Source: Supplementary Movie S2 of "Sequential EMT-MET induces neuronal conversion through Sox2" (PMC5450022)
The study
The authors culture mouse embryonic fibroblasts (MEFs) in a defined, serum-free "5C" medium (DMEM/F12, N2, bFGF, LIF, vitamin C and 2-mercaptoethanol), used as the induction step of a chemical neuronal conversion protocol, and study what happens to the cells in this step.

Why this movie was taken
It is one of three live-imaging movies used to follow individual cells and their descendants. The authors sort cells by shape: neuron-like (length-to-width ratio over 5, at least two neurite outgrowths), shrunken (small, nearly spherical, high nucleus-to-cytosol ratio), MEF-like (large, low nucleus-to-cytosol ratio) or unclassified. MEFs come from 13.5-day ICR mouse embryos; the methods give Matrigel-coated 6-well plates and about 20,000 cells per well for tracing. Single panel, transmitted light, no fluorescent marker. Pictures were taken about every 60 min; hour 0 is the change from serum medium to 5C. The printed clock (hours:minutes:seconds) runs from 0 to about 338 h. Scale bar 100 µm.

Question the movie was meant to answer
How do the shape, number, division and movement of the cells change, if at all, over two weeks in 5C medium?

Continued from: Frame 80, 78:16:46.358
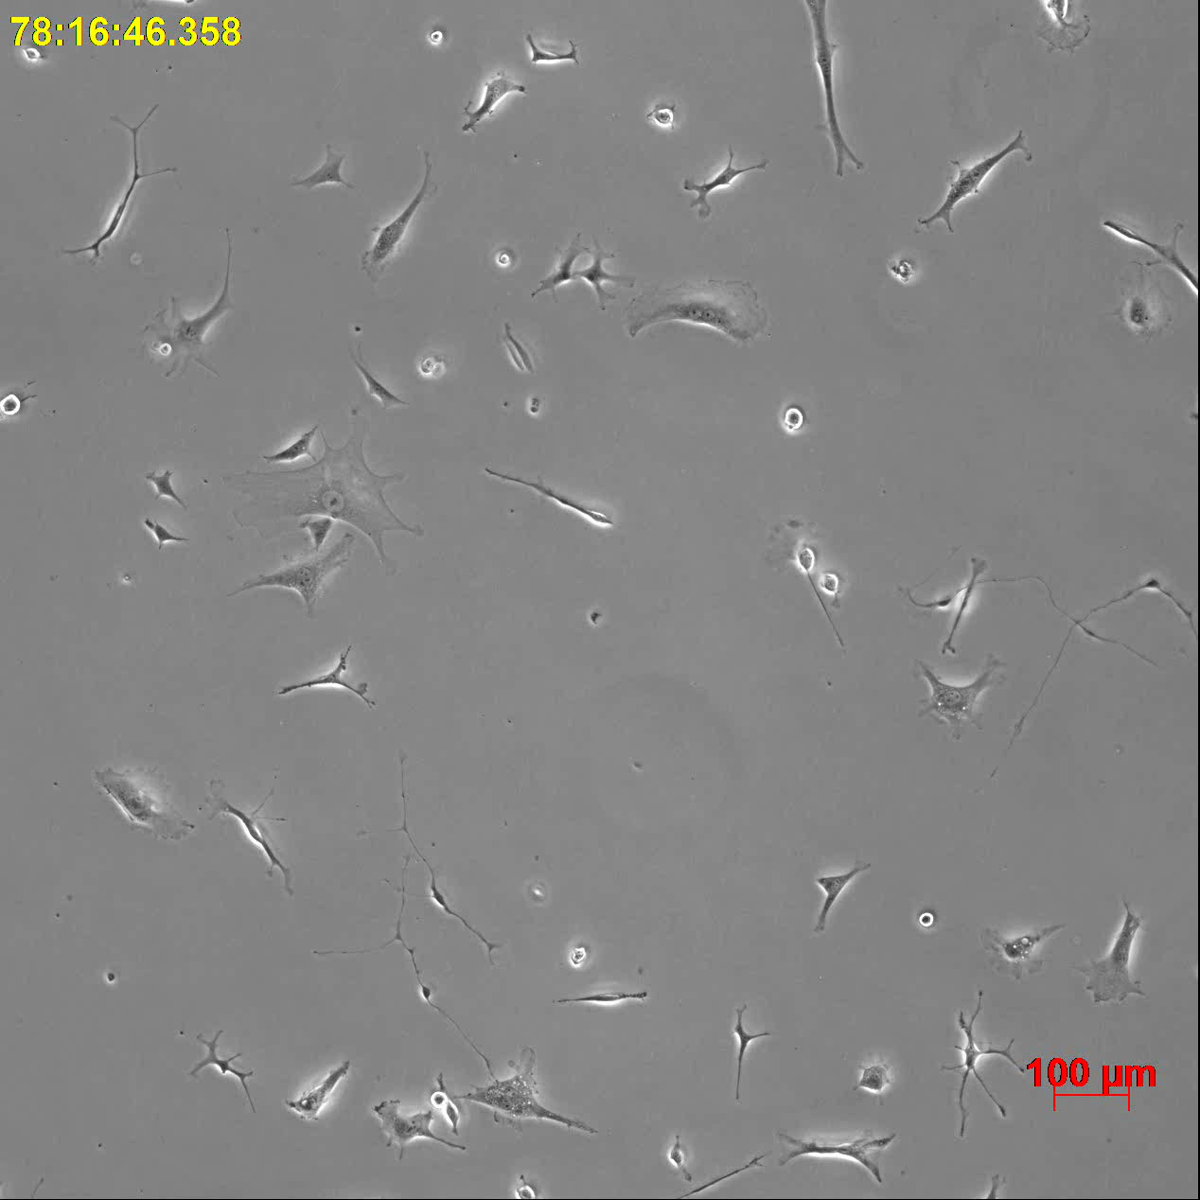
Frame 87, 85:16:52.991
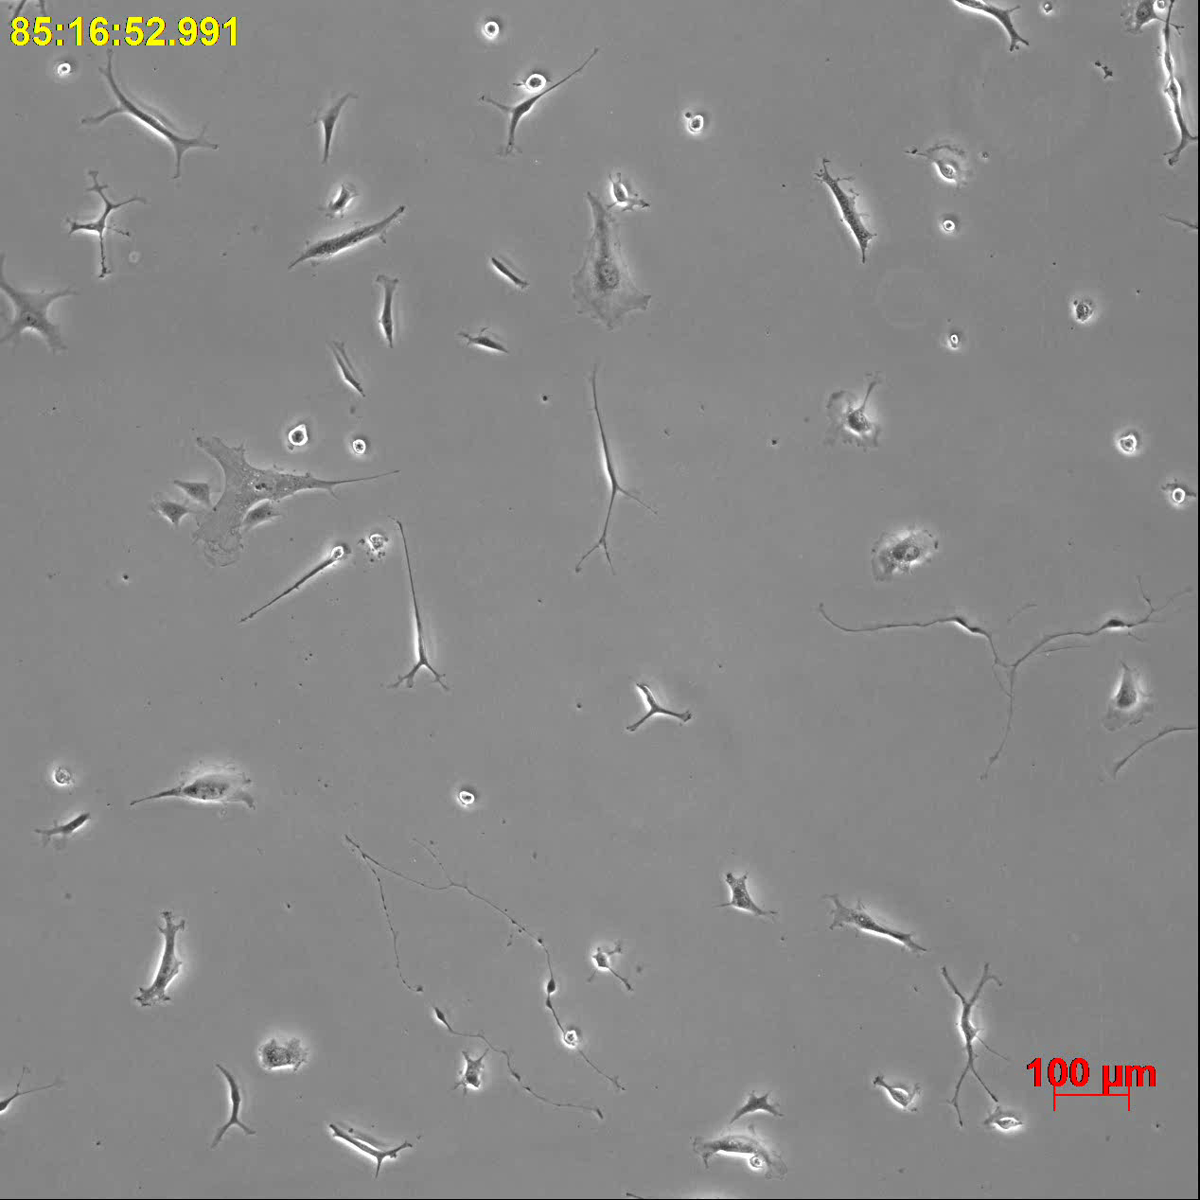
The slender, small-bodied cells keep their organisation while the fibroblasts around them turn over, so they probably have a more stable, microtubule-supported cytoskeleton. Near the right edge I counted one such cell, but there are two: a fibroblast lay across the second at 78 h. Both persist to 85 h, their bodies shifting only modestly and their long processes crossing or touching. Contact guidance or adhesion could hold them together, but nothing here shows a synapse.

The lower-left pair move unequally. One body advances about 190 µm in seven hours along its leading process while its partner shifts only about 35 µm, and both now lie on long, beaded processes that meet at their rear ends. Beads may be varicosities or organelle clusters, or early degeneration; persistence will tell.

The fibroblasts repolarise too fast for hourly tracking. The largest flat cell stays near its site but stretches, then redraws its margin, with the three small cells remaining close against it. The lower-right stellate cell keeps its place but reorganises its arms into an elongated, forked form, weakening its neuron-like appearance. Attached numbers remain near 50, with rounded cells still present, so there is no clear net growth.

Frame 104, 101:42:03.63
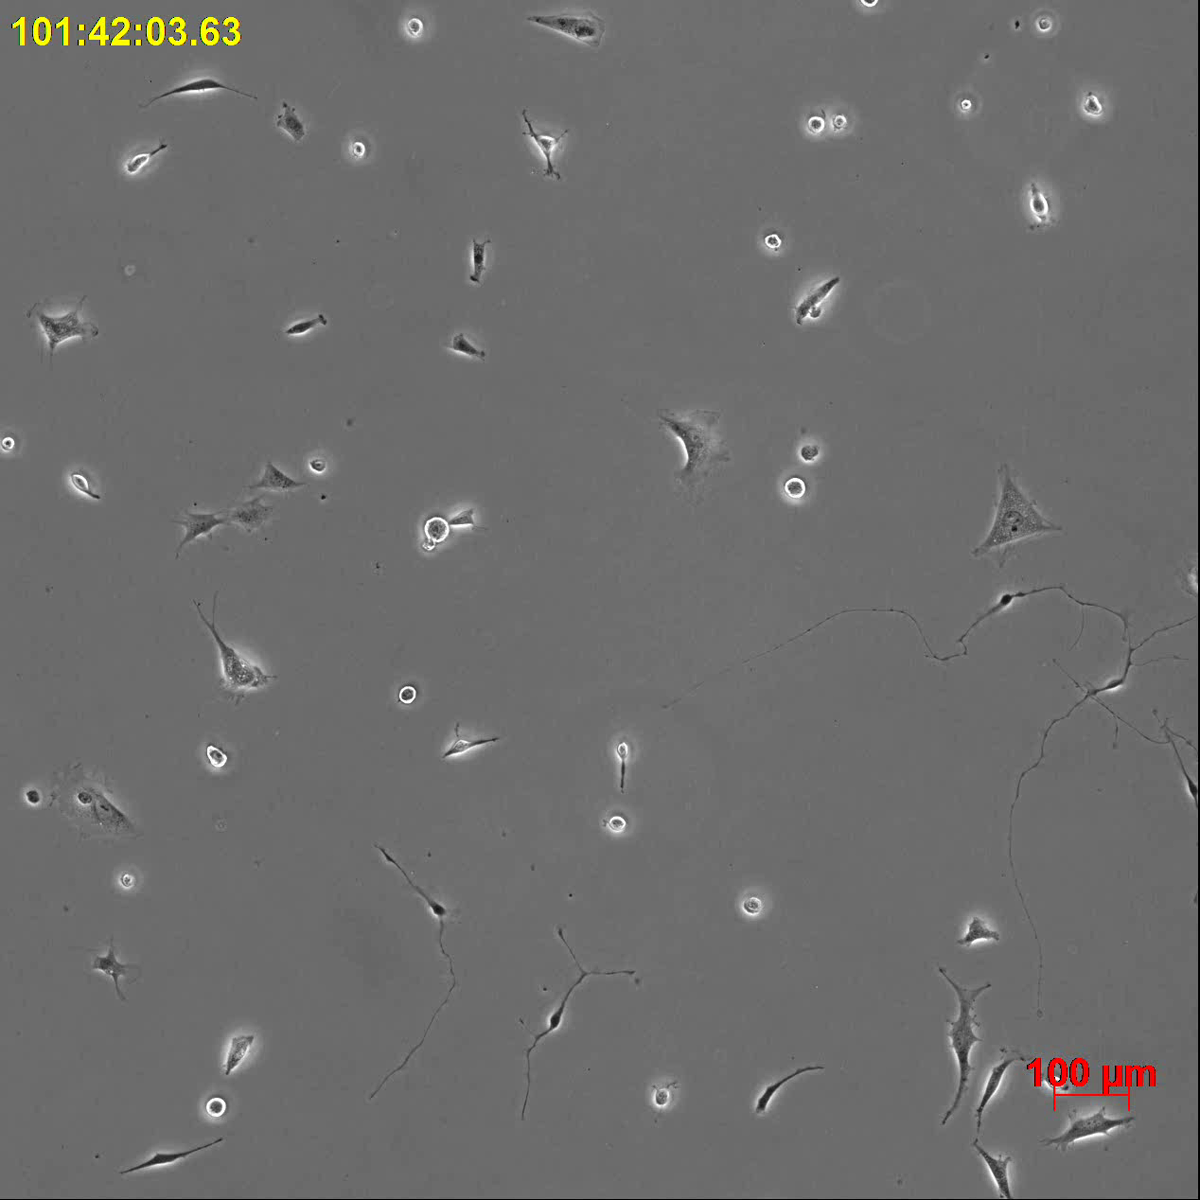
The fibroblasts contract abruptly near the end of this interval, while the slender, small-bodied cells keep their processes. Until 98 h the fibroblasts still stretch and repolarise. By 101:42 many are short or round, and both large flat cells have narrowed. The background dims and the clock breaks its regular rhythm, so handling, perhaps a medium change, is a likely trigger: cooling or fresh factors could raise actomyosin contraction or loosen adhesions. Reversible retraction is therefore as plausible as death. One earlier death is clear: a blistered cell near the large flat cell breaks into small fragments by about 90 h, probably by apoptosis.

Near the right edge, the two slender cells now extend processes roughly 400–500 µm long. The lower-left pair also persists with less beaded processes, making degeneration unlikely. Their resistance fits microtubule-supported shafts, though lineage remains unknown. The lower-right stellate cell stays put but broadens into a more fibroblast-like form, further weakening its case as a neuron.

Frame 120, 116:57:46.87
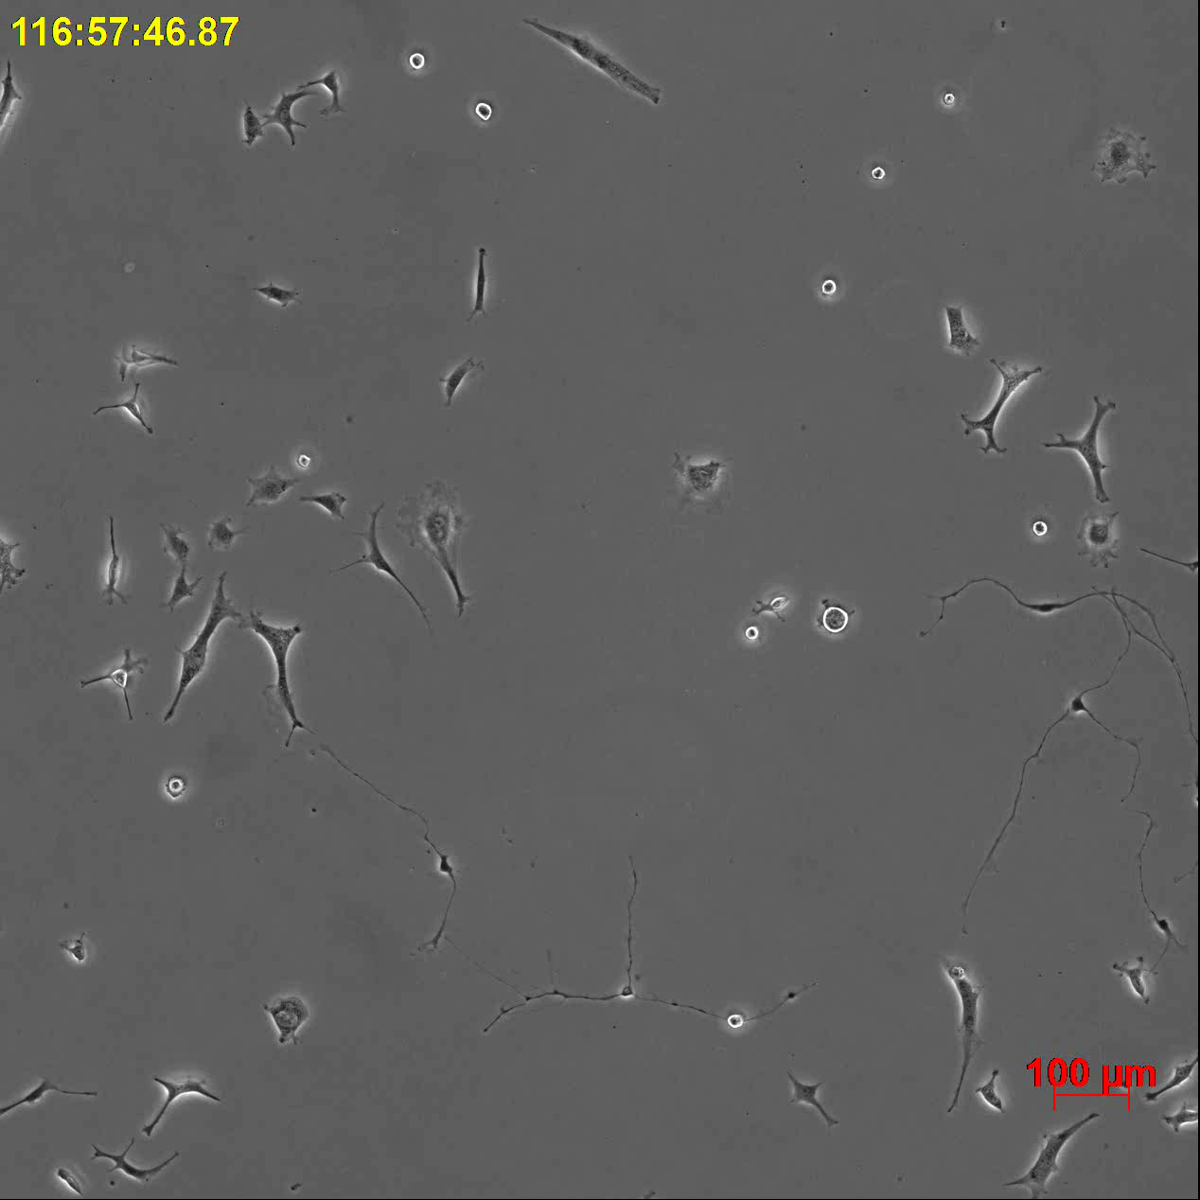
The fibroblasts recover from their abrupt contraction, and the small cells at left multiply. The large flat cell at left has spread again by about 103 h, and by 117 h rounded cells have fallen from about 20 to 11. Reversible actomyosin contraction after handling therefore fits better than widespread death, though loose cells may also have floated off. The central flat cell probably crawls some 300 µm leftward, ending with a broad front and a long tail, so even large MEF-like cells remain motile without serum.

Three small cells near the left flat cell become five. One draws out at 106 h and is two touching cells an hour later, then two separate ones; a second shortens and is replaced at about 111 h by two cells joined by a thin strand. With no other small cell nearby to arrive, local division is the best reading, probably driven by bFGF and insulin. The daughters stay small and close together.

The slender cells remodel without losing their organisation or visibly dividing. In the lower-left pair, processes meet, part and approach again, while one body shifts about 100 µm and ends at a three-way branch. Near the right edge, one cell withdraws most of its longest process, so these shafts are dynamic. This fits microtubule-supported processes with body translocation, as in immature neurons, but proves neither identity nor conversion. A rounded cell on a lower process could be dying, dividing or merely attached.

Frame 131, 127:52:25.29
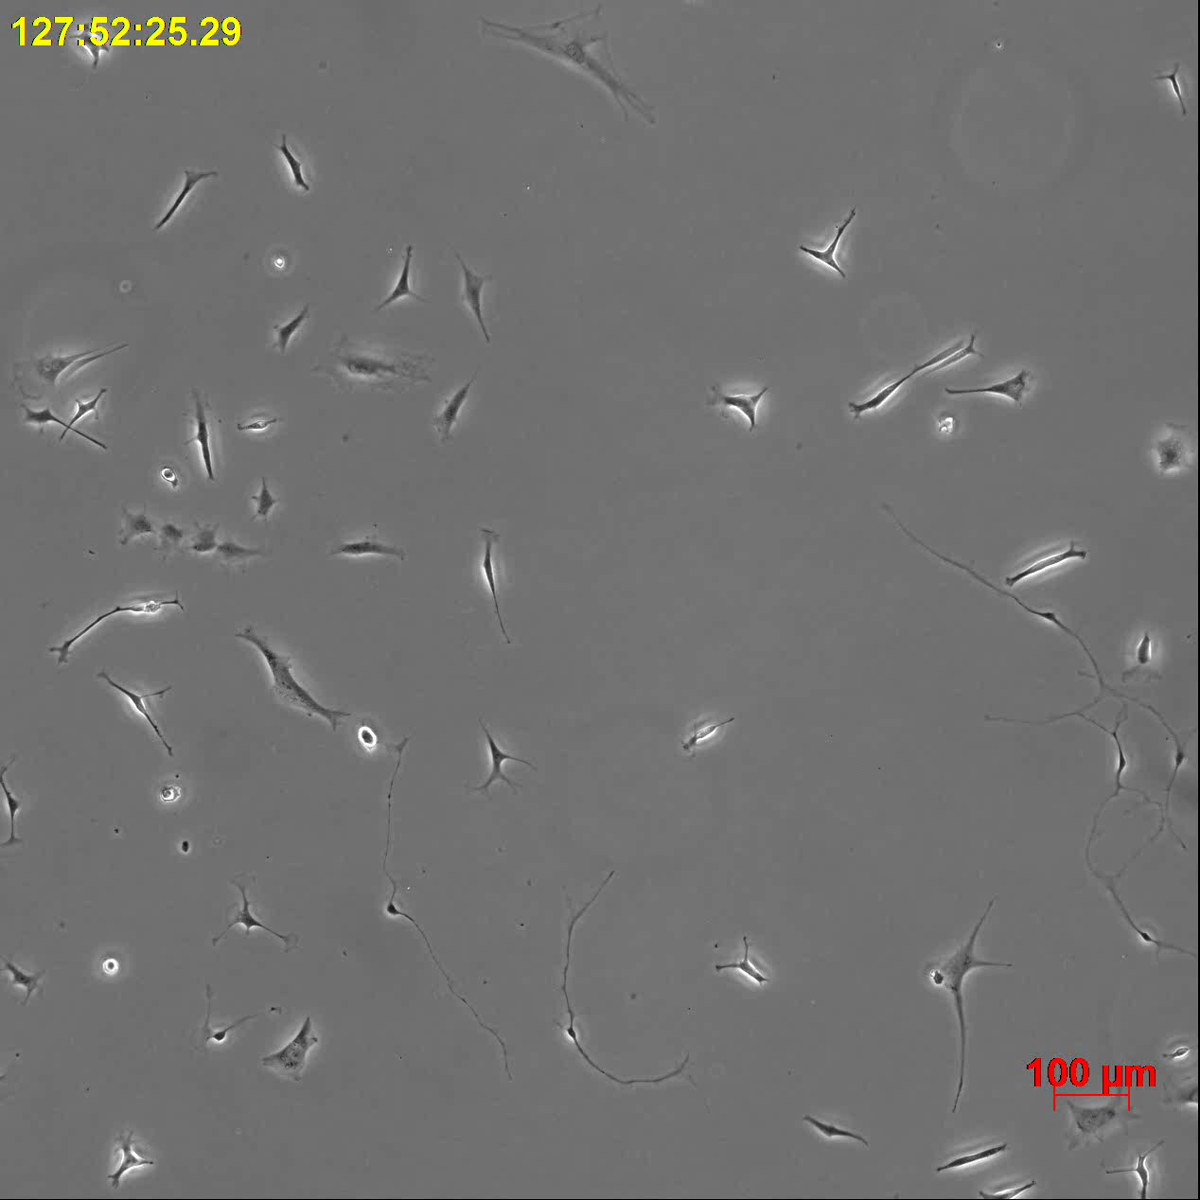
The slender cells keep extending, withdrawing and turning their processes, while keeping small bodies. In the lower-left pair, the three-way branched cell gives up its T shape: its body moves about 90 µm and it becomes bipolar with one curved process, so its branching was temporary. Near the right edge, one long process reaches the lower-right stellate cell until about 121 h, then has withdrawn by 123 h, suggesting exploratory contact rather than stable attachment. Four slender bodies are now there, the extra one probably arriving from outside the field.

The rounded cell on the lower process lasts to about 126 h; a small three-armed cell then occupies its site. It was probably alive and respread, making death or ordinary mitosis less likely.

The small cells at left rise from five to six when the last undivided one is replaced, at about 118 h, by a touching pair. Four then line up in a row with two nearby; shared ancestry, probably helped by cell–cell adhesion, explains why they stay together.

The fibroblasts remain plastic: the top spindle flattens, while the central flat cell drops its tail and travels some 240 µm. Rounded cells fall to about six, with attached numbers near 50–55, so death is not visibly increasing.

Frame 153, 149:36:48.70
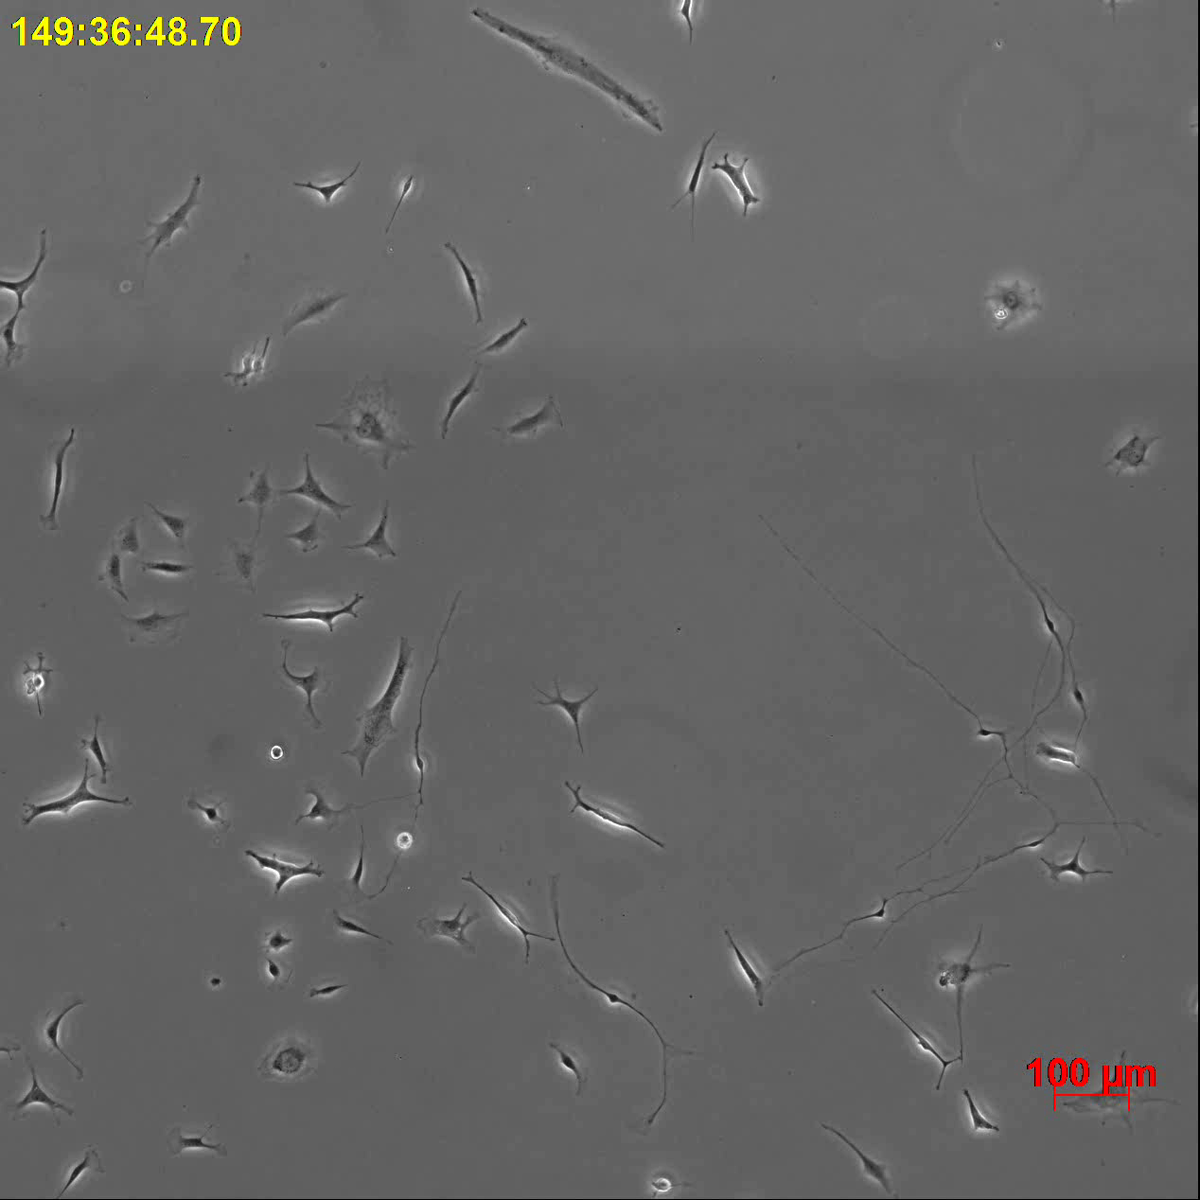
The small cells at left enter another round of division, about 25 h after the first divisions in this group. Between 131 and 132 h one becomes a touching pair that has separated an hour later; the leftmost draws up into a bright body at 132 h and is two cells at 133 h; another splits between 134 and 135 h. Six cells become roughly ten by 135 h, and the group then loosens without scattering. These replacements happen cell by cell inside the patch, so local division under bFGF and insulin explains the rise better than arrival from the edge. Field-wide, attached cells rise to about 65–70, with few rounded cells, so division probably now exceeds loss.

The slender cells show no such increase, but keep moving. One lower-left body travels about 190 µm along the line of its process while its partner's curved process straightens. Near the right edge, five bodies now lie among longer processes, some running side by side, probably by adhesion or contact guidance. The leading body advances some 150 µm over the last 7 h, resembling neuronal migration; lineage remains open.

The large flat cell below the patch folds, shortens, spreads, then elongates along a new axis, so it is still remodelling like a fibroblast.

